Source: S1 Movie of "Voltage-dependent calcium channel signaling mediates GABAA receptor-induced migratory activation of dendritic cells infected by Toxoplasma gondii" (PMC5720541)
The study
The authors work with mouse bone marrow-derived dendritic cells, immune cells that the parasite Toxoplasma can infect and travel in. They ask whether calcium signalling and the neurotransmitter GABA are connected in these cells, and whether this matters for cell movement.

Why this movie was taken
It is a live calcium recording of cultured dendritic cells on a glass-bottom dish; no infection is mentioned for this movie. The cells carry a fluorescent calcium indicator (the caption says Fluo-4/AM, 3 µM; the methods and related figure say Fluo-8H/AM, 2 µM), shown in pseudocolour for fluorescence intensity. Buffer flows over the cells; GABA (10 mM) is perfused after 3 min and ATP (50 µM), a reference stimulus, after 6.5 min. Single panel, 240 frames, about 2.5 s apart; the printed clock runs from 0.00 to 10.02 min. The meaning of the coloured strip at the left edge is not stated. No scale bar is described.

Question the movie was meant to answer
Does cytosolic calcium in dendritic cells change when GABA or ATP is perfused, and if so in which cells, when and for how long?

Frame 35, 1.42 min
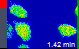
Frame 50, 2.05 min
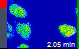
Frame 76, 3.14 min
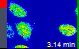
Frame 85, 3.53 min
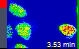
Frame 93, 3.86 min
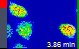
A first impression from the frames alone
A distant edge cell repeatedly lights up or appears when the middle cell starts a spontaneous transient. Seen in frames and notes: the edge sliver becomes bright or visible from about 1.3 min, at about 2.93 min and at about 5.62 to 5.75 min. The middle cell begins or carries a whole-cell rise at 1.4, about 2.95 and 5.5 to 5.75 min. The sliver also appears at the shared events near 3.6 and 6.97 min. The isolated cell lies close to the sliver and takes no part at 1.42, 2.93 or 5.7 min, so a field-wide illumination or simple focus change is a poor explanation. The notes treat each appearance separately; the recurrence is the new point. Inference: the two cells might share a drive, such as a diffusible signal (for example released ATP) or fluctuations in flow that only some cells sense. If so, the middle cell's activity is not purely cell-autonomous. Only a few pixels of the sliver are visible, a brief appearance near 9.5 min has no clear middle-cell partner, and three coincidences could be chance or the sliver's own movement.

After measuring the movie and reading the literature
Edge cell's match with distant cell is weak
A barely visible cell at the picture's edge brightened four times without a stimulus, and by a blind count only two of those matched a rise in a cell across the field, no better than another cell matched, so the two cells are not shown to be linked.

The reader proposed that a sliver of a cell at the right edge lights up whenever the middle cell of the left cluster starts a spontaneous calcium rise, hinting at a shared drive. The brightenings exist; the specific pairing does not hold up.

The decisive test came out against it. Detecting onsets blindly outside the stimulus responses, the sliver has four events (1.30, 2.89, 5.58, 9.43 min) and the middle cell four (0.42, 1.38, 3.27, 5.62 min). Two of four match, at 9 s or 15 s tolerance (p about 0.10 and 0.27), and the top cell matches the same two of four. In hand-chosen windows three of four fall within 15 s (p=0.041), with the sliver first or tied, so the middle cell does not lead.

Some evidence favours the reader. Over stimulus-free time the two traces correlate at 0.68, the highest of 15 pairs, above surrogates (p=0.0005), and 0.58 remains after accounting for the other four cells. But seven other pairs also pass p=0.05, the value falls to 0.26 without two events, and it vanishes after 7.7 min. The isolated cell, said to take no part, changes by only 7% or less, yet before GABA its trace follows the sliver more closely (0.85) than the middle cell does (0.73).

The sliver is a real cell: it responds in the GABA and ATP windows. It is also a poor gauge. At ATP and at 5.65 min it brightens within a fixed outline, but at 1.4 and 2.9 min its footprint widens (edge-to-centre ratio about 0.4 against 0.11 at rest), whether by movement or a stronger rise. Stage shift was too small to explain this. The 2.9 min event also sits at the nominal switch to GABA, when the bottom cell rises.

The best reading is largely independent baseline activity with a few coincidences, perhaps helped by small flow disturbances. That last part is inference: cause and mechanism are untested, and apyrase, flow-off and wider-field recordings are missing. There is one field and no second movie.

In the source paper, Fig 2, S2 Fig, S1 Table and the imaging text were opened. No synchronous baseline activity is mentioned in the passages read; Fig 2C plots baseline bumps near 1.6 and 5.65 min in a trace resembling the top cell, which agrees with the match not being private to one pair. The nearest opened paper, a nanotube review, already describes long-distance calcium transfer between dendritic cells. Nothing here establishes a new form of it.

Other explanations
1. Specific signal between these two cells (released ATP or nanotubes): about 8%. For: highest of 15 pairs; such signals are described for dendritic cells. Against: 2 of 4 blind matches, equalled by the top cell; no visible link; no constant lag. Needed tests, not runnable here: apyrase, flow off, wider field.
2. Sliver brightening is movement only: about 12%. For: edge ratio about 0.4 at 2 of 3 events. Against: fixed outline at 5.65 min, onset within a few frames, no stage shift, responds at GABA and ATP.
3. Field-wide illumination or focus artefact: about 5%. Against: cells differ in sign and onset at each event.

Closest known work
PMC5788888 (opened, calcium passages): review stating that dendritic cells pass calcium flux through tunnelling nanotubes within seconds to cells up to 500 micrometres away. Nearest opened paper. Same: calcium events in separated dendritic cells. Differs: there a physical link carries it; here no link or transmission is shown. Nothing established is left as new; what would remain is spontaneous, resting synchrony.
PMC5979498 (opened, dendritic-cell passages): review describing dendritic-cell ATP release through pannexin-1 with P2X7 in an autocrine loop. Same: candidate messenger. Differs: no spontaneous synchrony described in the passages read.
PMC5720541 (source, opened): unsynchronised baseline bumps plotted, not discussed in the passages read.
Abstracts only, not opened: PMC3356328 (AMP raises dendritic-cell calcium) and PMC6297820 (shear causes ATP release and calcium signals in endothelium).

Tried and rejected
Colour-map inversion in cols 72-75 for the sliver: mostly background, replaced by green excess in cols 76-77. Prominence onsets merged the middle cell's slow ramps. Half-rises in hand-chosen windows favour coincidence; the blind steepest-rise detector replaced them and weakened the claim. Circular-shift p values in short windows are too liberal. Signal-to-noise and the middle and bottom cells' values in the GABA window of a check are invalid (two-frame baseline) and not used. Whole-movie correlations reflect shared GABA and ATP responses. Phase surrogates assume stationarity, which slow transients violate, so their small p values are generous. Green saturates, so sliver amplitudes are not calibrated.

